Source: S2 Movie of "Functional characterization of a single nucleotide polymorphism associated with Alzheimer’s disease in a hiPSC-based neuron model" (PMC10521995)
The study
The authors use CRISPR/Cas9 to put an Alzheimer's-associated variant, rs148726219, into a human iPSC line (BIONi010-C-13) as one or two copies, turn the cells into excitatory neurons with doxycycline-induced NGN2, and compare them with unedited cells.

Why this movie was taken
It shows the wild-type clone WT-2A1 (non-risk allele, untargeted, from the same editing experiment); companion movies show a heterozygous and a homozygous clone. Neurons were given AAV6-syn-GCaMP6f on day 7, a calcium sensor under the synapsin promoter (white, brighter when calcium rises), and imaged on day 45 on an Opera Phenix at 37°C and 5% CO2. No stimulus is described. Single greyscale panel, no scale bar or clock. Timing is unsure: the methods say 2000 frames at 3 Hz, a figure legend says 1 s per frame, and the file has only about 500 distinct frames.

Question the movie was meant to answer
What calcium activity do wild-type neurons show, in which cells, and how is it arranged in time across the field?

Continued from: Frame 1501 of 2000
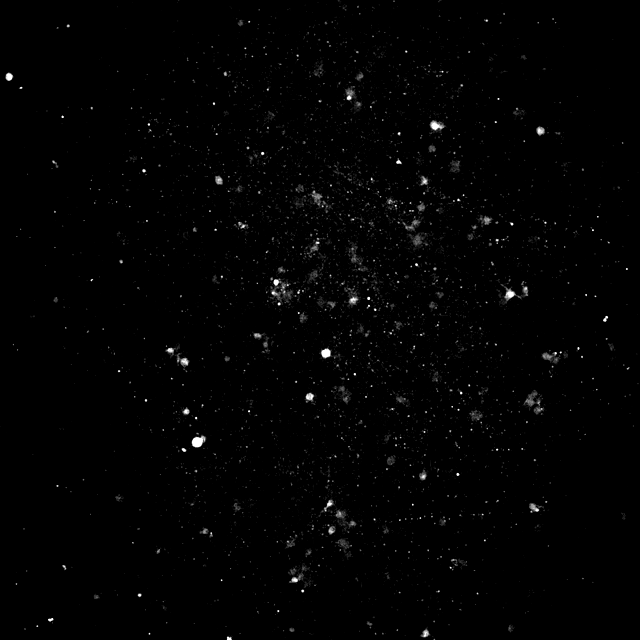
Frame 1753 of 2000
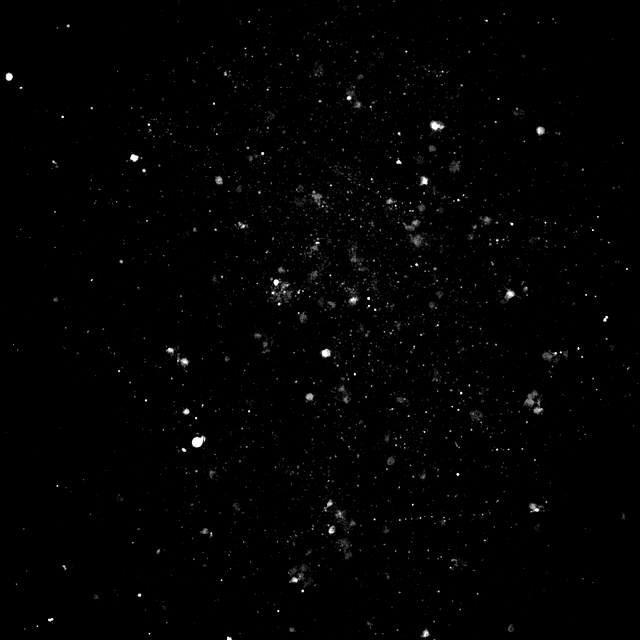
The neurons continue to fire shared bursts throughout, about ten of them. The widest are at frames 1553, 1621, 1681 and 1729, with roughly 60 to 70% of the tracked somata, so recurrent excitation still spreads even though bursts are generally smaller than early on. At 1543 the ring-shaped soma, edge cluster, large clump and V-shaped neuron brighten together. At 1585 the edge cluster and V-shaped neuron are bright again but the ring-shaped soma is dark. Since bursts clear within seconds, this partial state probably reflects renewed firing in a subset; the ring-shaped soma stays quiet from just after 1545 until it rejoins at 1621.

Two touching somata near the isolated round soma can fire separately, one bright at 1585 and 1711, the other at 1669, so even adjacent neurons need not fire together. The sparse-edge soma holds plateaus from about 1581 to 1621 and from 1729 into this frame, now near 40 frames long and about 148 apart. A small soma beside the V-shaped neuron, quiet for most of the movie, has shown long, ragged calcium elevations since about 1441, so slow activity can also begin late.

The isolated round soma goes on flashing, often with the network, and only happens to be dim at several sampled points. The multipolar neuron's processes fade by 1753, probably as its firing declines.

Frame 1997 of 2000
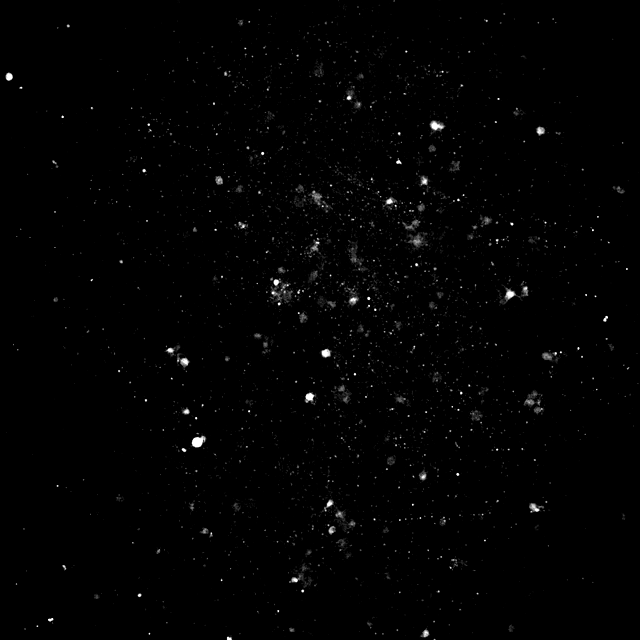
The neurons fire four clear shared bursts in this last stretch, at frames 1781, 1801, 1869 and 1941, fewer than in any earlier stretch of this length. The burst at 1801 still takes in more than three quarters of the tracked somata, so recurrent excitation spreads widely when it ignites; what has changed is that it ignites less often, with pauses of about 70 frames. Frame 1875 catches the aftermath of the burst at 1869: the ring-shaped soma, which was dim at 1869 itself, is lit beside its compact neighbour, and the edge cluster is still raised. By 1916 the ring-shaped soma is dark and most cells are lower.

The multipolar neuron's processes reappear and remain visible at 1997, so their earlier fading was reversible, probably reflecting renewed firing. Smaller events continue: the compact neighbour rises modestly at 1956 without the ring-shaped soma, and the isolated round soma brightens strongly at 1997 in a low network. The sparse-edge soma begins its eleventh plateau at 1873, just after the burst, and ends it near 1909. The small soma beside the V-shaped neuron rises at 1941 and stays high to the end.

Across the movie, these wild-type neurons combine irregular shared bursts of changing membership with individual firing and a few slow, self-timed cells.

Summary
These NGN2 neurons form a spontaneously active network: firing lets calcium in, and recurrent glutamate synapses probably spread it, so many cells brighten together. In other NGN2 cultures, with astrocytes, blocking AMPA receptors abolished synchronous firing (PMC11198861). The movie opens in a burst, and about 85 further shared bursts follow, at a median spacing of 18 frames (6 seconds at 3 Hz, 18 at 1 s per frame) but very irregularly. They become rarer: 28, 22, 21 and 14 in successive quarters. The file updates only every 4 frames, and nearly all bursts fill one such image, so their true length and rise are unresolved.

Endings are abrupt: about three quarters of the rise is lost by the next image. Vesicle depletion or slow potassium currents probably stop the firing; a model shows that adaptation alone can suffice (PMC5808224). Each burst recruited a different subset. Signal falls by roughly a sixth over the movie, consistent with mild bleaching, which cannot explain the flashes.

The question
Wild-type neurons show irregular, spontaneous, partial bursts, with individual firing between them. A burst typically includes about two thirds of the tracked somata (about 40 to 86%); 137, 457 and 741 are among the widest, and 89, 141, 461 and 745 show collapse. The edge cluster joins about nine in ten, the large clump and isolated round soma more than eight, and the ring-shaped soma six, while also firing alone. About a tenth of bodies barely change. Active cells are spread across the field, and no travelling wave is resolvable. Measured the same way, the companion heterozygous field bursts more rarely but almost all-or-none, and the homozygous field is also more synchronous than this one. With one field per clone, that cannot be assigned to the variant.

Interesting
1. A few neurons keep slow clocks of their own. The sparse-edge soma holds 11 square calcium plateaus, 60 shortening to 36 frames long, every 200 shortening to 145 frames; the long-neurite neuron cycles about every 48. Intrinsic pacemaker currents or internal calcium release could do this. Confidence is high for the pattern, low for its cause. Test by blocking glutamate receptors, then sodium channels, then calcium stores, with patch recording.

2. The V-shaped neuron and one of the process-bearing pair keep signal after bursts more than almost all other cells. Across all bursts the V-shaped neuron is not active early, so it does not look like an initiator. It may clear calcium slowly or fire longer. Confidence is moderate for the pattern, low for its cause. Test with faster imaging and patch recording. Likewise, small bursts do not reliably precede large ones: the next burst is larger only about half the time.

3. Specks and beaded rows stay almost steady, rising about 3% in large bursts against nearly 50% for somata, and they are not saturated. Live firing axons should flicker, so many may be fragments of degenerated neurites or other steady fluorescence. Confidence is moderate that they are inactive, low for their identity. Test with a viability dye and staining for tubulin and synapsin.

